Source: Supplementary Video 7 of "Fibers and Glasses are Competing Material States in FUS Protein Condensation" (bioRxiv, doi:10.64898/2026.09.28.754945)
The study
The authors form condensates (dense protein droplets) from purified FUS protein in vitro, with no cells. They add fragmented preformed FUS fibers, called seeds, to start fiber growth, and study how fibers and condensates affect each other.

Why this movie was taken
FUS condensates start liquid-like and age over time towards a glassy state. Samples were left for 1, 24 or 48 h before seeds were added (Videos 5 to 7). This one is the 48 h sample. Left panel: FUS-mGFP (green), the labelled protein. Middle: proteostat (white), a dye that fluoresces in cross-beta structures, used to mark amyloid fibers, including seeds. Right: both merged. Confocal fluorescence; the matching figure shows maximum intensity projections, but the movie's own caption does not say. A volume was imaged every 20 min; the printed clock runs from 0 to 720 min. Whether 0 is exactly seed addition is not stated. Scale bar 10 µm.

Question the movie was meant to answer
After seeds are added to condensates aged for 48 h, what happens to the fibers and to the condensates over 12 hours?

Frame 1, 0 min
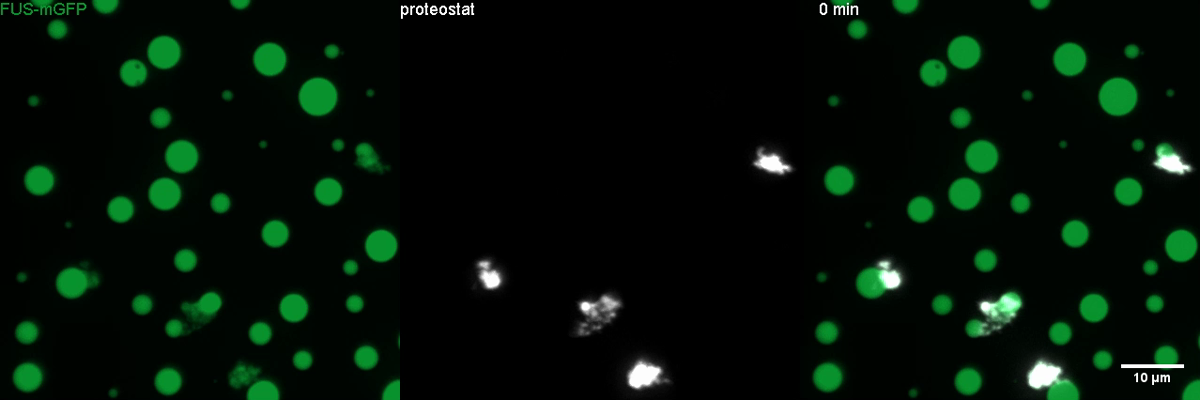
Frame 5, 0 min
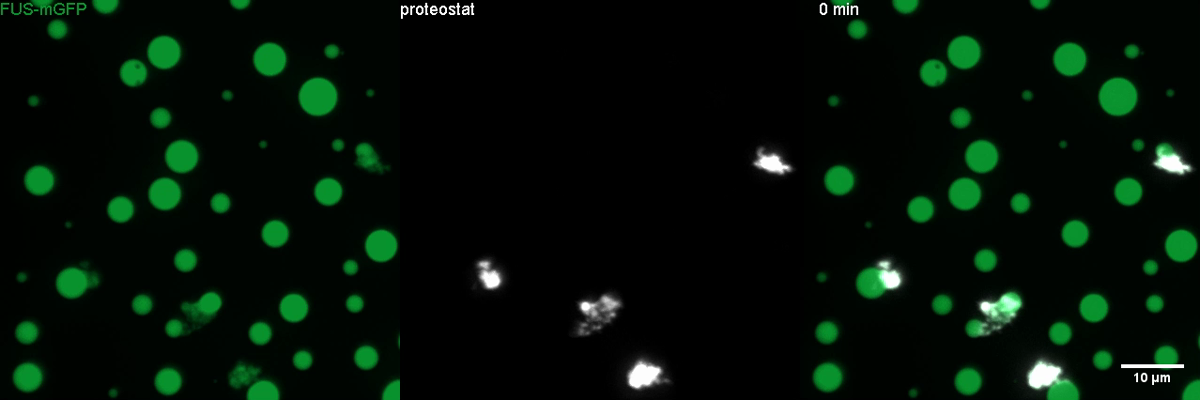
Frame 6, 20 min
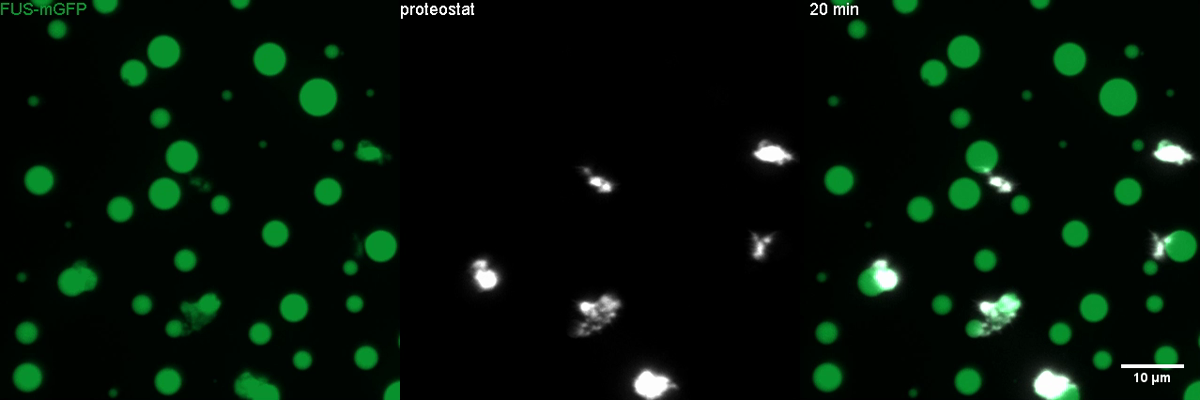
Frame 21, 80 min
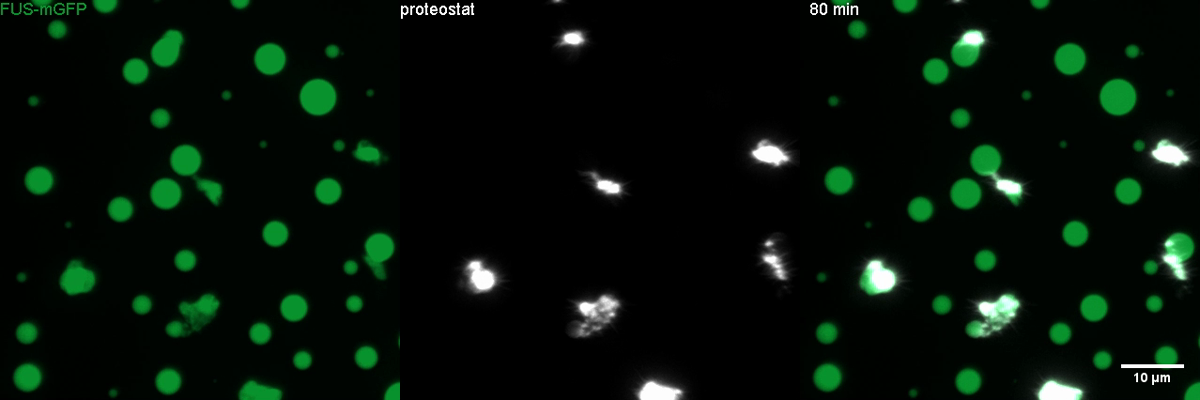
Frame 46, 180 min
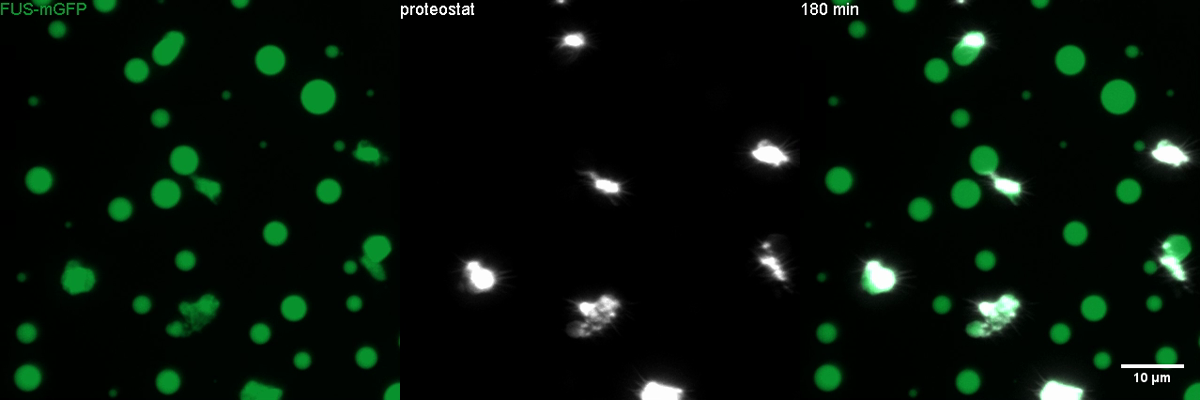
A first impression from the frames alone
Isolated condensates shrink by nearly the same fraction whatever their size, and the smallest do not disappear. Frames: the largest isolated condensate, mid-sized ones and small ones all end about a quarter to a third narrower. Several roughly 1 µm condensates are still present at 720 min. Established: loss limited by diffusion gives a constant rate of change of R squared, and loss limited by the interface gives a constant rate of change of R. In both cases small drops should vanish long before a 6 µm drop has lost a third of its diameter, and ripening would remove them even faster. Inference: loss proportional to size fits a process acting throughout each drop, such as first-order release from an arrested interior, contraction of a gel-like network that expels solvent, or a common osmotic change. This would be a different aged-state behavior from simple evaporation toward fibers. However, the observed fusion argues against a fully arrested gel.

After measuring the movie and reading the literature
Aged protein droplets shrink in proportion to size
In one 48 h and one 24 h aged FUS sample, the clean droplets (11 and 12) lost close to the same fraction of their radius over 12 hours although their starting radii differed two- to fourfold, which a single surface-limited rate, the authors' reading, does not predict; why is untested.

What is missing comes first. There is no unseeded aged movie, one field per age, and the Extended Data were in none of the files. The size law below is seen; its cause is not tested.

When fibers drain the solution around FUS droplets aged for 48 h, do small droplets go first? Mostly not. Of 31 candidates, 23 could be followed to the end; 11 clean ones, 1.29-3.03 µm in starting radius, end at 0.699 ± 0.014 of it. Loss of radius scales with size to the power 1.07 (0.99-1.21). Seven of seven small objects are still there at 720 min, though blur hides their exact loss.

The 24 h movie is similar but not identical: 12 droplets, ratio 0.668 ± 0.023, exponent 0.86 (0.85-0.88). Small droplets lose a somewhat larger fraction, and 5 of 17 small objects are lost from view. Choosing survivors does not create the law: among all suitable droplets followed to 240 min, the exponents are 1.00 (n = 19, 48 h) and 0.87 (n = 15, 24 h).

Scale drift and distance to fibers do not explain it; sensible edge rules agree, while fixed grey levels give lower exponents, as fading would. Contraction is disfavoured, since droplets of equal size are not brighter at the end.

The source averages all radii into one curve per age and concludes surface-limited loss. One surface rate removes the same thickness from every droplet. That misfits final radii by 0.17 µm at 48 h and 0.36 µm at 24 h, against 0.03 and 0.05 for proportional loss. Averaging hides this.

Release throughout the droplet is my first choice, at 35%. All 14 curves at 24 h are exponential in time, as it predicts, but only 1 of 12 at 48 h is, and the 48 h rate is uneven. A surface rate that rises with size, or a common change in the solution, stays nearly as likely.

Whether aging causes the law is open. In the 1 h movie, three droplets below 1 µm shrink far faster than large ones (exponent -0.50, n = 11 of 36), but above 1.1 µm the result cannot be told from equal thickness loss. In Video 2, a young sample, two droplets give 0.87 late on.

The nearest theory opened gives exchange times that grow with R or R², never independent of size. The observation is new as far as I searched. Deciding test: seeded and unseeded aged samples with calibrated volumes, fitting rate against size.

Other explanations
1. Surface-limited loss whose conductance rises with size (larger droplets age more slowly or differ in composition). About 28%. For: keeps the authors' mechanism; the 48 h time curves allow linear R. Against: needs conductance nearly proportional to R over fourfold.
2. Common change in solution or equilibrium (salt, redox, protein integrity, a mobile fraction leaving a collapsing network). About 25%. For: acts on all droplets alike; 48 h droplets go on shrinking after the paper's proteostat curve is flat, from about 200 min (Fig. 4c); uneven rate over time. Against: does not by itself set how loss is shared; untested. The unseeded young control in Fig. 2g keeps its volume to about 270 min.
3. Whole-droplet contraction without protein loss. About 6%. Against: GFP at matched radius does not rise; quenching or strong bleaching would be needed.
4. Imaging artefact. About 5%. Against: fixed pair distances, steepest-edge exponents 0.96 and 0.90, unclipped 24 h movie agrees. For: fixed grey levels give lower exponents.
5. One constant interface-limited or diffusion-limited rate for all droplets. About 1%. Fit errors 0.171 and 0.352 µm (48 h), 0.355 and 0.744 (24 h), against 0.026 and 0.046 for proportional.

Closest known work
Nearest opened: PMC11424094 (passages), theory of condensate exchange. Same: separates dense-phase, dilute-phase and interface limits. Differs: exchange at equilibrium, not shrinkage; its three times scale as R², R² and R, none independent of R. Left as new: the measured near-proportional loss of aged FUS droplets. 
PMC11733949 (passages opened): volume loss by release of components under salt; bulk volumes, no single-droplet size law, no aging. 
Abstracts only: PMC11288893, FUS droplets mature at their surface, which would suggest size dependence; PMC13684751, condensates suppress amyloid; PMC11759064, simulated aging with solvent loss; PMC13645380, limits of exchange from FRAP. 
Jawerth 2020 (the preprint's reference 16) was not found as full text and not opened. No matching size law appeared in 7 searches.

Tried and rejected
Scale change: rejected. Edge rule: five tried, fixed levels lower the exponent. Distance to fibers: not significant. Survivor selection: refit without it holds. My earlier count of droplets that a constant rate would erase (9 of 18 at 24 h) used only survivors, so it is withdrawn as evidence. Contraction: disfavoured by GFP at matched radius. A clean switch with age: not secured. At 1 h with R0 > 1.1 µm the 100 min exponent is -0.27 (-1.13 to 0.20, n = 8); at 240 min, all sizes, -0.14 (-0.46 to 0.06, n = 7). Both exclude 1 but not 0. First tracking mis-followed three moving droplets and was replaced by a check.

